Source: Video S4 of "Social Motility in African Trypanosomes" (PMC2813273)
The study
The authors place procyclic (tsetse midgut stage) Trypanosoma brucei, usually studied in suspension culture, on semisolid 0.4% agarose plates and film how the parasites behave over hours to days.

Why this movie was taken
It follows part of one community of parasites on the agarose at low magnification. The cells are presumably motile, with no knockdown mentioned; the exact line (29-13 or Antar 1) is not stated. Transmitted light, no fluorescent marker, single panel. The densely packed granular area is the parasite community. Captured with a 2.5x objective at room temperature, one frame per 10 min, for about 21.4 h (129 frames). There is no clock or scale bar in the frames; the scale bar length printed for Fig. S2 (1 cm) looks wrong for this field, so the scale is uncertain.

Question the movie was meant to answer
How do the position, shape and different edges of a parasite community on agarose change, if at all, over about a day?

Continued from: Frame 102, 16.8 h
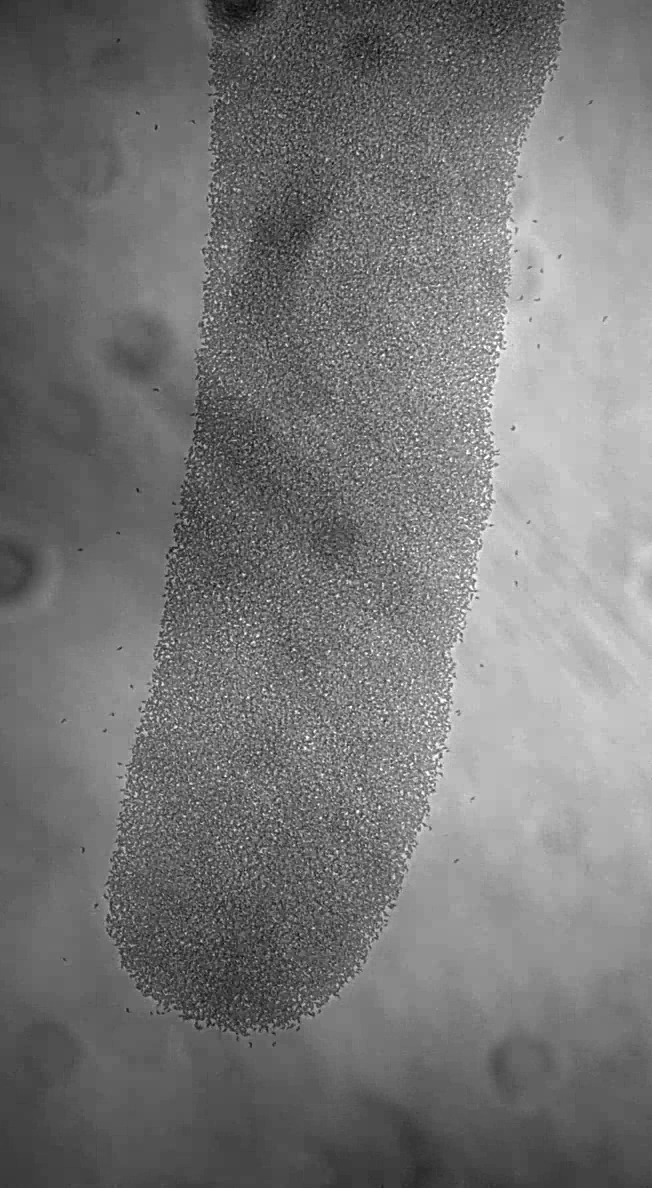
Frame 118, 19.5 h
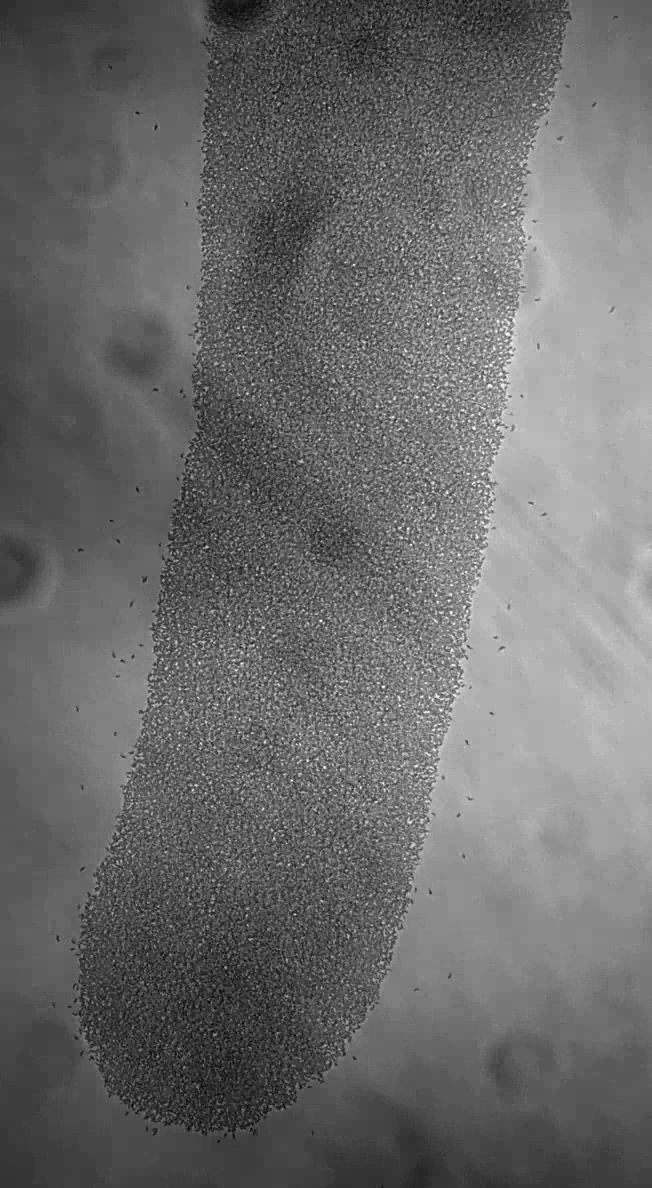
The trypanosomes keep moving the column forward but slow further, gaining about 12 or 13 cell lengths at the tip in 2.7 h, between 4 and 5 per hour. The head moves left by another three or four, while parasites fill out the right shoulder.

The older sides are spreading too. The upper right flank shifts outward by one to one and a half cell lengths, past ground where lone parasites had been, so these were probably overtaken or rejoined the group. The left flank gains up to about one. Division may contribute: the visible community enlarged by about 13%, of which cells doubling once a day could supply some 8%. Supply from behind is therefore a smaller part of the growth than before. Division alone, however, does not explain why tip advance far exceeds sideways spread, so flagellum-driven polarised migration remains the likelier source of direction.

More lone parasites now lie near both flanks and around the head, but most stay within a few cell lengths, so dispersal is still minor. Several outlying cells beside the left flank remain fixed, and the lone one that had moved away from the right flank has stopped again, about eleven cell lengths out.

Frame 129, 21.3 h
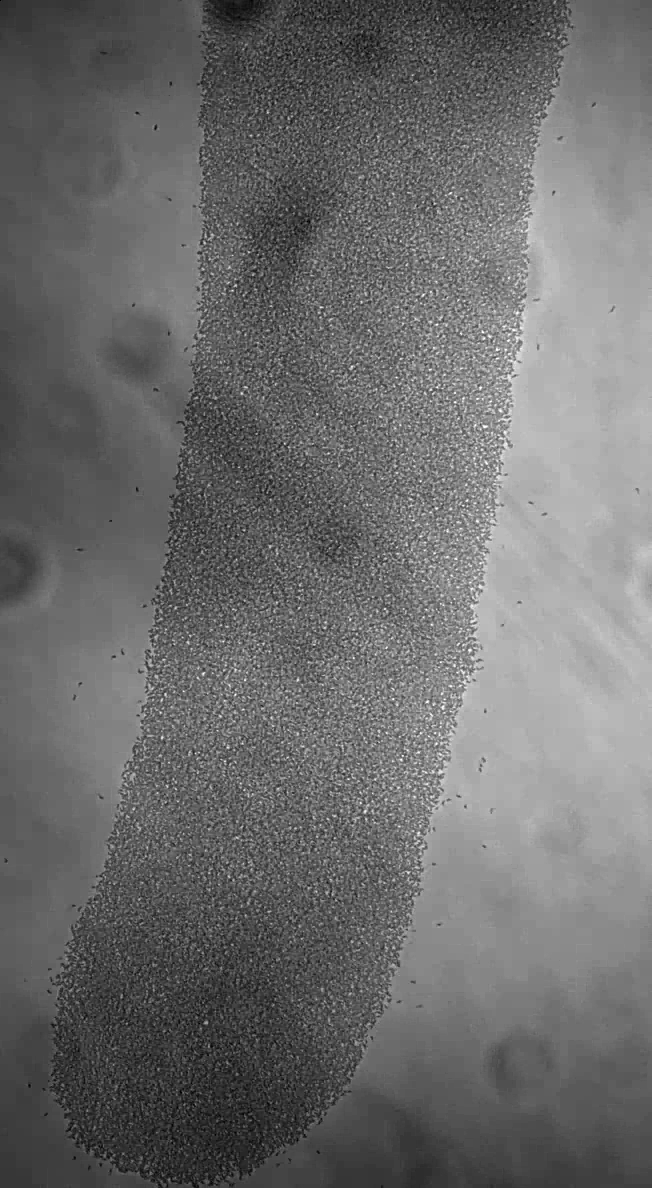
The trypanosomes are still extending the column in one direction, but at their slowest pace so far: the tip gains five or six cell lengths before it meets the limit of the field at about 21.2 h, some 3 or 4 per hour, without stalling. The head moves left by about three more cell lengths, while parasites fill out the right shoulder by one or two. A low bulge has formed on the right flank above it, but elsewhere the sides shift by only about a cell length.

The visible community grows by nearly 9%, of which one doubling a day could supply about 5%, but division would not direct most of the gain to the tip. In later work, procyclic communities acidified their surroundings and early procyclic cells moved away from the acid [PMC8807625]; a similar gradient could guide this front, though nothing here reports pH.

Several outlying cells remain fixed, but one far beyond the right flank, 12 to 17 cell lengths out, changes position in almost every frame from about 19.7 h. A cell can thus stay motile well away from the group, so distance alone does not explain why others stopped. Over the day, the community remained cohesive and polarised, advancing mainly at its tip.

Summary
Procyclic trypanosomes confined to a gel surface moved here as a crowd: cells stayed packed behind a blunt front while a few strayed singly. At 0 h only the community's tip was in view. By 6.0 h it had become a nearly parallel-sided column, far too large to come from division of the few cells first visible, so parasites must have entered from outside the field. Flagellar motility probably drove this, although growth or fluid spreading elsewhere could have pushed.

The older sides changed little, the left drawing in by about a cell length before 10.3 h, then both crept outward. Meanwhile the head curved to one side and met the limit of the field at about 21.2 h. The tip never stalled, but it slowed step by step, from about 8 cell lengths per hour over the first 6 h to fewer than 5 over the last 7 h, a fall of roughly 40%. After 13.0 h, division within the visible column, at the one doubling a day reported on plates [PMC4214818], could have supplied about half of the enlargement, but not its direction.

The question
The movie answers this clearly for the front and sides, but only partly for the whole community. The front crossed nearly the whole field, and a rounded cap (0 h) became a straight finger (6.0 h), then a curved one (13.0 to 21.3 h). The edges behaved differently: between 13.0 and 21.3 h the tip gained nearly 40 cell lengths, while the older right side moved outward by about three and the older left side by one or two. This is polarised advance with modest late widening. The rear never enters view, so I cannot say whether the whole community moved or merely extended a projection. Without cell tracks or a non-motile control, migration remains an inference.

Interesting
1. The front slowed while the sides widened (6.0, 14.1 and 21.3 h). Cell supply, nutrients or surface fluid may have been running down, or the gel drying. The slowing is measured, its cause unknown. Tracking sparse fluorescent cells at controlled humidity, with fresh medium or division blocked, could separate these.

2. The head kept curving to the same side beyond the oblique gel band (13.0 to 21.3 h). In later work, projections from a lone community always curved clockwise unless a neighbour was near [PMC4214818]; this bend has the same sense if the view is not mirrored and the rest of the community lies behind the column. Parasites may instead have followed a chemical gradient, avoided an unseen neighbour or met uneven gel. The curve is certain, its cause a guess. Imaging pH, placing neighbours deliberately and repeating on uniform or buffered plates would test it.

3. Some lone parasites left the flanks, shifted about, then stayed in one place for hours, the longest from about 5 h to the end. They were absent when the column first arrived, so they are probably stopped cells rather than debris. Drying gel may have stranded them, yet one still cell moved off again (16.8 h) and another kept moving more than ten cell lengths out (19.7 to 21.3 h), so distance from the group alone does not immobilise them. Whether the still ones were alive is unknown. Viability staining, faster imaging and adding a tiny drop of medium would help.

